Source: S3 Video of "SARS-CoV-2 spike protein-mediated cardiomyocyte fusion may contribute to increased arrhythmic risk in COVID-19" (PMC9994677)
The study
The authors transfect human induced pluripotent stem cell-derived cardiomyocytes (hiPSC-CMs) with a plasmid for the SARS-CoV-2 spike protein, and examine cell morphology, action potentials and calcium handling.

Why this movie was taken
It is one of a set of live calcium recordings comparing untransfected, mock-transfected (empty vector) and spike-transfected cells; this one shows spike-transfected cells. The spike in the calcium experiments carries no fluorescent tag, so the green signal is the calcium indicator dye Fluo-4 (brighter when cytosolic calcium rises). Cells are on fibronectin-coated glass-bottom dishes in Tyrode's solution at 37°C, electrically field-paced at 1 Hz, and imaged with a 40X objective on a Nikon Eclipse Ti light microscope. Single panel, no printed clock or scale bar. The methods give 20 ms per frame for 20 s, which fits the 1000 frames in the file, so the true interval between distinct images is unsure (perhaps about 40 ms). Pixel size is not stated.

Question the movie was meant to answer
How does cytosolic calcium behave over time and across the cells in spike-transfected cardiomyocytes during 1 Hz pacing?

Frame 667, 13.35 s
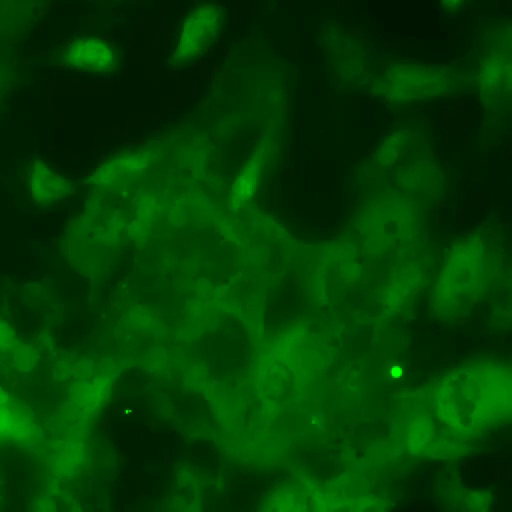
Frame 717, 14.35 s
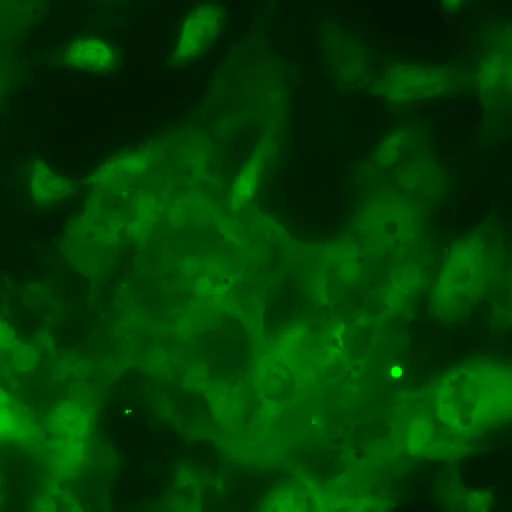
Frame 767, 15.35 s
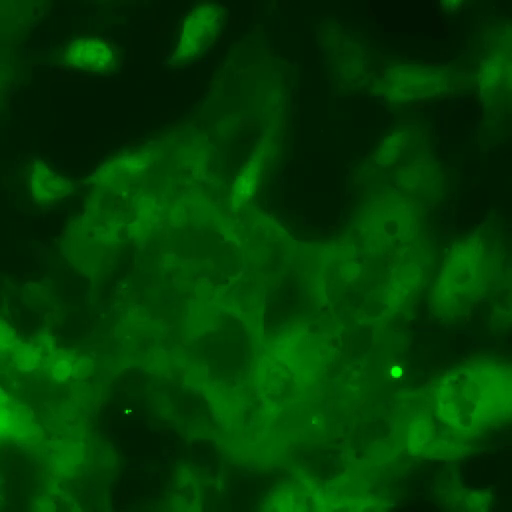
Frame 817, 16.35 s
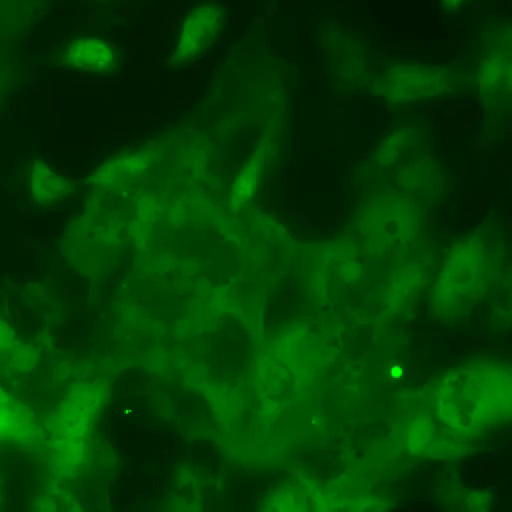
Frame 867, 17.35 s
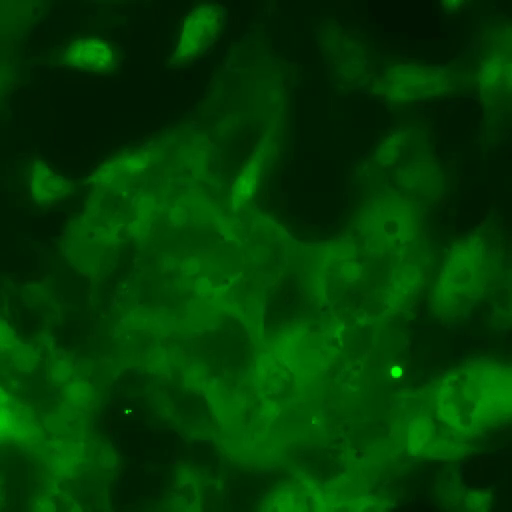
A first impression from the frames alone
Late calcium travels up and then back down a small patch over about 2.7 s, crossing stimuli like a slow circulating wave. Seen: signal is in the lower nuclei and lower strip (14.27 s), moves up to nuclei (14.51 to 14.85 s), stays in the upper nuclei (15.35 s), then lights nuclei farther down and the strip (15.75 to 16.35 s), which is still bright at 16.55 s. Upper nuclei light again near 17.2 s. The route outlasts two paced beats. Inference: a slow calcium wave may turn around inside shared cytoplasm, or pass between neighbours, with pacing only partly resetting it. A syncytium would give such a wave a continuous path. Independent releases in a chance order remain possible.

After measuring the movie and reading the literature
Calcium wave climbs, but no shown return
In one small patch of spike-transfected human heart cells, calcium crept slowly upward for about a second, but the apparent trip back down was mostly the next electrical beat lighting neighbouring zones nearly at once, and no repeating loop was found.

Tests that came out against a simple story first. The role swap between upper and lower zones happens in 1 of 18 consecutive beat pairs. The link between recovery time and response shrinks from 0.41 to 0.15 once calcium level at the beat is allowed for. Voltage, membrane identity and store refractoriness could not be tested.

The question was whether a calcium wave runs up a patch of spike-transfected cardiomyocytes, turns and runs back while pacing continues. The order of bright sites is as described, for one event in one movie.

The first leg is a slow spread. The lower zone lights with the 13.64 s beat; the rise reaches the middle at 14.16 s, N3 at 14.44 s and the edge of the upper zone at 14.64 s. A plane fit gives 0.99 upward, 81 px/s, R2 0.74.

The rest is not one travelling wave. The next beat lights the upper sheet and a separate bright cell almost together. N3 re-fires at 15.4 s from its lower/right edge, not from the bright upper nucleus N2. The strip and lower zone then light as a sheet on the 15.64 s beat, after which N3 rises once more from below. The apparent return is mostly the next beat exciting a different zone.

Uneven recovery may explain which zone answered here: at 14.6 s the lower zone, active 0.56 s earlier, did not respond, and one beat later the roles reversed. Across 137 blocks recovery time predicts response beyond beat-shifted nulls, but leftover calcium predicts it better (-0.63), and long intervals did not give larger responses. Cause stays open.

The circuit does not recur: no strict round trip, one looser pairing (P=0.071). A general detector found 3 reversed passages elsewhere in S3, 1 in S4 and none in S1, S2 or S5, so brief reversals of slow spread may occur in spike-transfected fields, though not as the claimed route. Off-beat onsets are 2.9% here and under 0.1% in the untransfected and mock movies, one movie each.

The paper already reports slow tsunami waves, sparks and lost pacing, without this local timing. Late, short-range release that depends on recovery is known in ordinary heart cells. What remains new is one local event, of modest interest. Membrane and nuclear stains, voltage imaging and a pause in pacing would settle whether these zones share one cytoplasm and why they miss beats.

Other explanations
1. A slow wave that turns and returns (about 8%). For: one up-then-down ordering; N3 fires before the beat that lights the lower zone; 3 reversed passage pairs exist elsewhere in S3 and 1 in S4. Against: N3 starts at its lower/right side, the lower zone lights as a sheet on the beat, no strict round trip, P=0.071, and the reversal detector does not flag this event. A path out of focus is not excluded.
2. Independent spontaneous releases in chance order plus pacing (about 20%). For: upward order occurs once (beat-shift P=0.41), order varies, role swap 1 of 18. Against: N3-mid (r 0.61) and N2-N3 (r 0.49, N3 later by 0.12 s) residual correlations exceed all beat-shift nulls (maxima 0.36, 0.32); up leg is graded (R2 0.74). But other pairs did not exceed their null (N2-mid 0.26 against 0.45; N3-P 0.28 against 0.29), and blurred light may be shared between neighbours.
3. Drift, focus or video coding (under 3%). For: visible blocks, uncertain frame interval. Against: drift 0.1 px or less, beat-locked timing, peak dF/F about 0.3-0.9, near absence of off-beat onsets in controls.
4. One syncytium or coupled separate cells: cannot tell; both fit.

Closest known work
Nearest opened: PMC9994677 (source): same movie; slow waves, sparks and failed pacing are already reported. Left as new: the timing and direction of one small local event.
PMC5796647 (Fowler 2018, opened by passages): late sparks and short ripples in single ventricular myocytes depend on recovery from refractoriness; ripples about 114 um/s over short distances. Similar: late, short-range release after a beat. Differs: confocal, single cells; recovery was tested there and only correlated here.
PMC6062622 (opened by passages): rat trabeculae with waves between paced beats that differ between neighbours, then synchronise. Differs: separate cells, with isoproterenol and caffeine.
PMC5071909 (opened by passages): theory of alternans from randomness, recruitment and refractoriness. No syncytia.
PMC8610601 (opened by passages): spike-driven fusion of hiPSC-CMs; passages returned contain no calcium mapping.
PMC3877395 (abstract only): spatially out-of-phase alternans, tissue model.

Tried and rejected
Path kymographs, activation maps with plane fits, mean-beat subtraction, ordered sequences against 2000 beat-shift surrogates, lagged residual correlations, recovery-response curves with beat-shift nulls and a partial correlation, zone-by-zone responses on 19 beats, off-beat onset counts and a reversal detector in five movies. Rejected: a repeating circuit; descent from N2 at 15.4 s; drift; and my own earlier idea of zones alternating regularly (1 swap in 18 beat pairs). The residual-variance map was dropped as a comparison because decline in S2 and slow tsunamis in S4/S5 inflate it. No um/s speed is given as pixel size is unknown. The round-trip test rests on one event; the reversal detector has no planted positive control and the claimed route is narrow for its window, so its zero in this window is weak.

